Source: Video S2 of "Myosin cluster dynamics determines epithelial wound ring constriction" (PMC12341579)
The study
The authors grow MDCK (dog kidney) epithelial monolayers around microfabricated PDMS pillars about 50 µm wide, then remove the pillars to leave round, cell-free wounds. They follow the actomyosin cable at the wound edge and the myosin clusters within it, and ask how these relate to wound closure, tension and RhoA activity.

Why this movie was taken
It shows examples of the two classes into which the authors sort clusters by their motion. Cells express MRLC-GFP (myosin regulatory light chain fused to GFP), shown in greyscale; brighter means more myosin. No drug treatment is stated. Two wounds are stacked: top labelled "Radial", bottom labelled "Tangential". The dark area enclosed by the bright edge is the wound. Each panel has a clock (hh:mm:ss) and a 20 µm scale bar. The clock runs from 00:00:00 to 01:19:00 over 80 frames, about 1 min apart. The bottom panel is blank by the last frame; this is not a biological event.

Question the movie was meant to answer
How do myosin clusters at the wound edge move over time, and what happens to the wound outline in each panel?

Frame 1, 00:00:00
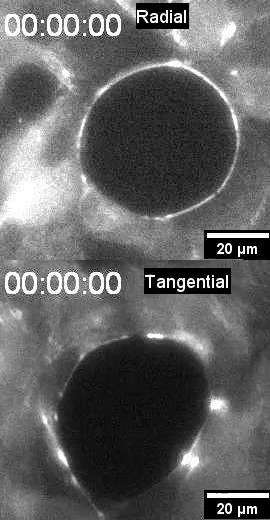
MDCK cells around each gap have lost neighbours on one side, and they line that free edge with actin and myosin II, the motor whose regulatory light chain carries the GFP here. In epithelial wounds generally, RhoA activates kinases that phosphorylate this light chain. The motors then assemble into filaments and pull on actin, and cell-cell junctions link each cell's segment into a ring that can tighten like a purse string, alongside lamellipodial crawling. Because tension in a curved cable pulls inward, the outline gives a rough guide to how evenly force is spread, though adhesion and crawling shape it too. The movie asks whether dense myosin clusters travel inward with the edge (radial) or along it (tangential).

At the start, the cells around the radial wound already share a thin, nearly unbroken myosin cable. It is almost circular and about 50 µm across, close to the pillar's imprint, and encloses an open gap about 47 µm wide, with only modest thickenings in the cable. Around the tangential wound, myosin is patchier: dense clusters sit at or just behind the edge, separated by faint stretches, and the outline tapers to a point beside a straight, myosin-rich flank. Tension there is probably uneven. Motion, and therefore class, cannot yet be judged.

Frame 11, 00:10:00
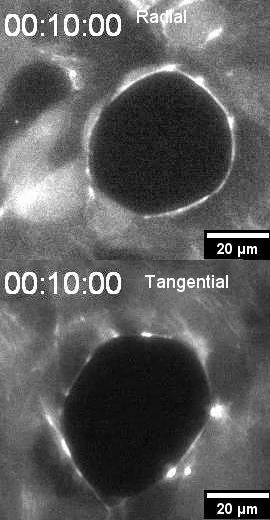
The cells have begun to contract both edges, and the two kinds of cluster motion start to separate. Around the radial wound the open gap narrows from about 47 to 44 µm, unevenly: one flank advances about 3 µm while the opposite side moves less. Its cable gathers into more distinct myosin beads, and most ride inward with the edge, although the bead beside the diffusely bright lower cell also slips sideways. The outline flattens slightly between beads, so local tension is probably becoming less uniform.

Around the tangential wound, the dense patch near the tapered end resolves into two spots. The leading one slides roughly 6 µm along the edge toward the tip while that edge hardly advances. The cluster at the top drifts the other way around the ring, so whole-ring rotation cannot explain both, and the surrounding tissue stays in place, so stage drift cannot either. Unequal pulling by neighbouring cable segments, or actin flow, could carry them. This wound has narrowed only slightly, from about 49 to 48 µm, and grown more angular.

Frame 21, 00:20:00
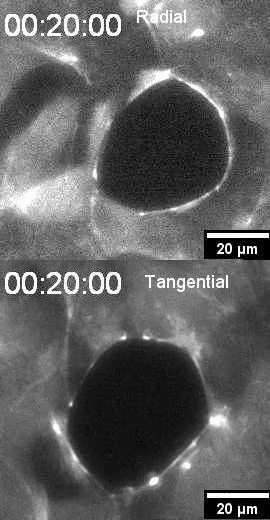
Around the radial wound, the cells keep tightening the ring, and the open gap narrows from about 44 to 40 µm. The same flank and the top each advance about 2.5 to 3 µm, while the opposite side moves about 1 µm, so the outline becomes less round. Behind that flank and at the top, the thin cable gives way to broad myosin-rich wedges, probably edge cells thickening or contracting. The top cluster moves inward to become a blunt corner. Beside the diffusely bright lower cell, one bead stays with the edge while its partner falls behind and fades along what is probably a junction.

The tangential wound closes at a similar pace, from about 48 to 45 µm, mostly because its tapered tip draws in and blunts. The leading cluster slides another 6 µm or so toward the tip, opening its gap to the trailing spot from about 5 to 12 µm. On the opposite flank, a small cluster where a probable junction meets the edge also slides about 3.5 µm toward the tip. The two upper clusters draw closer, and the flank streak shortens into a bright spot, suggesting local contraction. The main upper cluster has now nearly stopped, so its earlier drift was not sustained.

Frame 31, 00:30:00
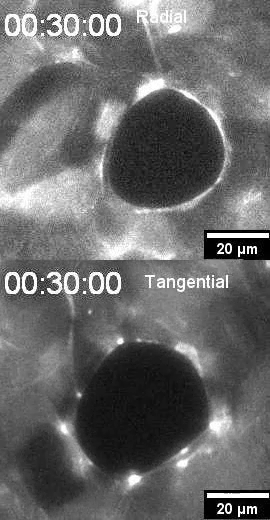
The cells around both wounds now even out their rings as they contract. The radial gap narrows from about 40 to 36 µm and becomes rounder again. The top margin now leads, advancing about 3 µm. Its cluster compacts and moves inward with it while also slipping a few µm sideways, trailing a thin myosin-lined strand that is probably a cell-cell junction under tension. Beads along the opposite flank spread into a smoother cable, so the beading seen earlier was not permanent; tension is probably more evenly shared there.

The tangential wound loses its tapered tip, which retreats about 5 µm, leaving a gap about 41 µm across. The leading cluster slides another 6 µm or so to reach that blunted end, while its trailing neighbour barely moves. Cable shortening, crawling or junction rearrangement could all have filled the tip. On the opposite flank, one cluster moves about 2 µm inward with the edge, so this wound's clusters are not all tangential. The smaller one at the probable junction reverses, sliding about 3 µm away from the tip as the edge advances, perhaps carried by that junction. One upper cluster dims while its neighbour persists, perhaps as its myosin filaments disassemble.

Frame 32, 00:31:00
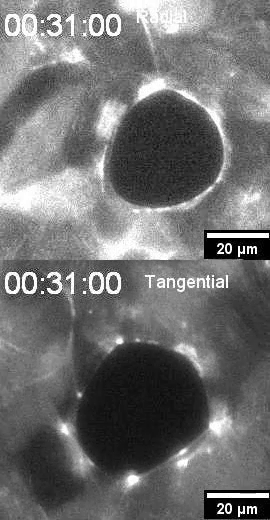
The cells contract only slightly in this minute, and no new cluster behaviour appears. The radial gap narrows by roughly 0.3 µm and keeps its rounded outline, close to the average pace of the preceding ten minutes (about 0.4 µm/min), which fits steady tightening rather than a sudden pull. Its top cluster and the strand behind it keep their relation to the edge. The lower cable looks slightly more beaded, but that is too small to distinguish from frame-to-frame fluctuation, so tension there probably remains fairly evenly shared.

Around the tangential wound, the outline barely changes. The leading cluster at the blunted end shifts about 0.3 µm farther along the edge while its trailing neighbour holds its place. That is near the measurement limit, but it matches the cluster's earlier direction, so continued slow transport along the cable is plausible. The clusters on both wounds persist through this minute, outlasting any brief myosin flicker.

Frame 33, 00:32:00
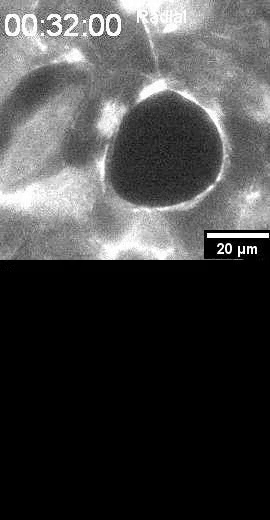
The cells around the radial wound keep their ring under steady contraction. The open gap narrows by about 0.4 µm, to about 35 µm, and keeps its rounded outline. The top cluster remains attached to the edge with its strand still straight behind it, so the probable junction there is likely still loaded. The lower cable looks smoother again, which supports reading last minute's beading as fluctuation.

The tangential record ends here: the panel goes blank with that wound still open, so its closure cannot be judged. Over its 31 minutes, the leading cluster slid roughly 18 µm along the edge, about 0.6 µm/min or 10 nm/s. Purified non-muscle myosin II filaments move along actin faster than this, at about 40 nm/s for isoform B and 130 nm/s for isoform A (PMC5829915), so the cluster was probably carried by loaded contraction or cable flow. The radial ring meanwhile lost about a quarter of its width, but one example per class cannot link cluster motion to closure speed.

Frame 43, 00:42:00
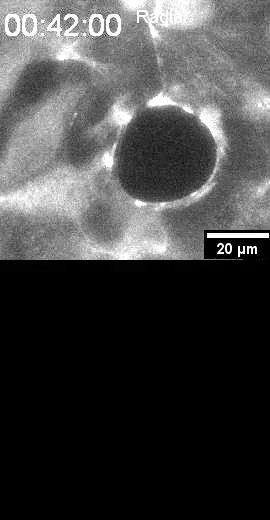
The edge cells keep drawing the radial ring closed while concentrating its myosin into fewer, denser clusters. The open gap narrows from about 35 to 30 µm, or 0.5 µm/min against about 0.4 before, while area is lost at nearly the same rate. The top margin leads, advancing about 5 µm at an even pace, while the other sides each gain about 1.5 to 2.5 µm. The top cluster rides inward with it and slips roughly 3 µm sideways, and its strand stays straight, consistent with a junction still under load.

On one flank, a myosin streak lying along the edge shortens into a compact spot, and the diffuse patch above it condenses where it meets the edge. Local contraction could do both, with new myosin assembly adding signal. On the opposite shoulder, the cable broadens into a bright wedge, perhaps partly because the cells are thickening. These clusters move mainly inward, supporting the radial class. The pointed top flattens, so clustering here does not keep the outline from staying nearly round.

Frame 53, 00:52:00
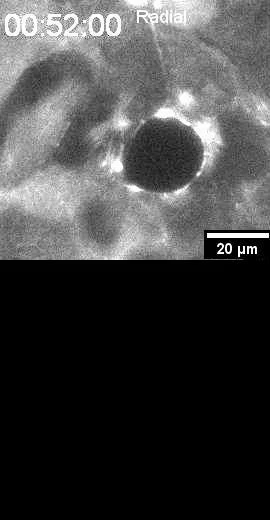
The edge cells close the radial ring faster while its continuous cable breaks up into separate myosin foci. The open gap narrows from about 30 to 23.5 µm, with more of the loss in the second half of the interval. All sides now advance, by roughly 2.5 to 4.5 µm, most of all the shoulder with the broad wedge. The share of the rim clearly brighter than the tissue behind it falls from about 90 to 70%, mostly in the last few minutes. The outline stays nearly round, so the separate foci probably still act as one linked ring. Shortening perimeter may help concentrate myosin.

The top cluster and the rounded flank bead ride inward with small sideways shifts, fitting the radial class. The upper flank cluster instead stays almost in place and dims as the edge moves past it, leaving myosin-rich streaks behind the rim. Along the lower side, the smooth band becomes beads that persist, unlike the earlier fluctuation. The strand behind the top cluster fades near the rim, weakening the case for sustained junction load there. Several µm behind the edge, a diffuse patch condenses into a bright focus, perhaps a contracting medial or apical myosin network in one cell.

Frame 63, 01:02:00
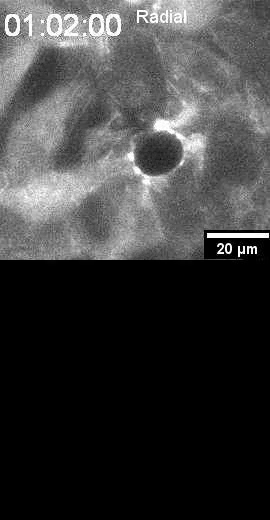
The edge cells close the ring faster still, and it draws in as a nearly round unit. The open gap narrows from about 23.5 to 13 µm, at a nearly constant 1.0 to 1.1 µm/min, against 0.7 before, while area is lost at about the previous rate. Tighter curvature may help: at a given tension, a smaller ring pulls inward harder per unit length.

Two beads on one flank show radial motion clearly. Both ride inward with the edge, and their spacing falls from about 9 to 5 µm, in proportion to the shrinking perimeter, so neither needs to slide much along the cable. The top cluster also travels inward and compacts. The opposite flank advances most, about 6 to 7 µm, as its broad myosin wedge dims and trails behind.

The beads on the lower side fade, so they were less durable than they seemed, and a new spot with a streak behind it appears there late. The off-edge focus loses its shape, leaving a diffuse streak joined to the top cluster; its myosin probably disassembled or merged.

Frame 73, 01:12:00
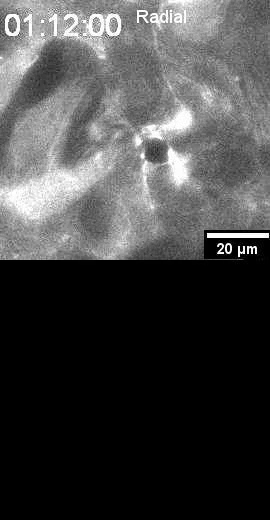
The edge cells keep drawing the ring inward, but more slowly, and more of their myosin now lies behind the rim. The open gap shrinks from about 13 to 7 µm, at 0.6 to 0.7 µm/min against 1.1 before, while area loss drops by about two-thirds. Tighter curvature therefore no longer speeds closure; crowding or tissue resistance may be offsetting it.

The remaining rim clusters become blunt corners of a slightly squared opening, but they no longer move only radially. The upper of the paired flank beads slides about 5 µm around the rim toward the top while moving only about 2 µm inward. The rest of the rim does not turn with it, so a cluster in this radial wound can switch to mainly tangential motion. Cable flow, or a junction shifting along the edge, could carry it. The lower bead blends into a straight myosin-rich strand running outward, probably a junction pulled by the ring.

Two broad masses brighten behind the edge, the upper from about 65 min and the lower by about 69, and the top cluster spreads and breaks up in the last few minutes. The upper mass develops where the off-edge focus had faded, so that loss was not lasting. Medial or apical contraction could gather this myosin, though cell thickening would also brighten it.

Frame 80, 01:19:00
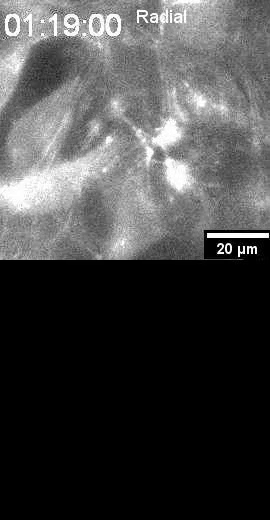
The edge cells keep closing the radial ring, but the gap is still open at the end, about 3 to 4 µm across after starting at about 7. It narrows at roughly 0.5 µm/min, still shrinking in the last minute though perhaps more slowly. Crowding may be holding it back, and the greyer interior could be thin protrusions or out-of-focus cell.

The rim is also reorganizing. The flank bead that had slid toward the top now stays in place as the rim moves on, and becomes part of a line of spots leading to a medial focus, probably along a junction between neighbours. The lower strand shortens and fades. The diffusely bright cell's tip gains a myosin spot and withdraws about 2 to 3 µm while the rim moves farther inward. Fewer cells may therefore share the edge. Of the two broad masses, the upper moves inward and compacts against the rim; the lower compacts nearly in place.

Overall, this wound's clusters mostly travelled inward, at least until about 62 min, while its outline stayed nearly round, whereas the other wound's leading cluster slid along a more angular edge. One wound of each kind cannot show which causes which.

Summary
MDCK cells around each gap line their free edge with an actin-myosin II cable. The cable is probably coupled through cell junctions, so its contraction, together with crawling, can draw the edge inward. MRLC-GFP reports where myosin gathers, not tension or motor activity directly.

Around the radial wound, a thin, nearly continuous cable at 0 min enclosed an open gap of about 47 µm. Myosin gathered into clusters as the gap narrowed to 36 µm by 30 min, and the cable broke into foci around 50 to 52 min. The gap reached about 13 µm at 62 min and stayed nearly round. Closure then slowed, myosin built up in broad masses behind the rim, and about 3 to 4 µm remained open at 79 min.

The tangential wound began with patchy myosin, a tapered tip and a gap of about 49 µm. It looked more angular at 10 min, lost the tip by 30 min, and was then about 41 µm across. Its record ends after 31 min.

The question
The movie answers this partly. Around the radial wound, most clusters travelled inward with the edge, shown best by the top cluster (10–62 min) and the paired flank beads (52–62 min), while the outline shrank and stayed nearly round. Some slipped sideways or were left behind, and between 62 and 72 min one flank bead slid about 5 µm along the rim while moving only about 2 µm inward.

Around the tangential wound, the leading cluster slid about 18 µm along the edge by 31 min (0, 10, 20, 30 min), while its tapered outline became rounder. The gap lost about 30% of its area in 30 min, against about 40% for the radial wound. One flank cluster there moved inward and a small one slid along the edge and then reversed, so the classes mix within both wounds. With one wound each and unequal durations, the movie cannot link cluster motion to closure speed, tension or RhoA activity.

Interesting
1. The radial gap lost area at a nearly steady 25 µm² per min until 62 min, rising slightly from about 24 to 29, then at only about 10 and finally 4. MDCK gaps left by PDMS blocks also close with a near-linear fall in area (PMC4510701). Constant cable tension against tissue drag could do this, though crawling may contribute. I am fairly sure of the trend, not the cause. Laser cuts of the cable at several gap sizes, with and without Rac or Arp2/3 inhibition, would test it.

2. Neighbouring tangential clusters moved very unequally: the leader slid far while its close neighbour barely moved (10–30 min). The cable may contract or flow segment by segment. I am fairly sure of the motion, not the mechanism. Imaging actin and E-cadherin together, with photobleached marks on the cable, would separate flow from turnover.

3. Myosin masses brightened behind the radial rim after 62 min, perhaps because medial or apical networks take over late contraction. I am unsure, since cell thickening would also brighten them. Z-stacks with a volume marker and local optogenetic RhoA inhibition would help decide.

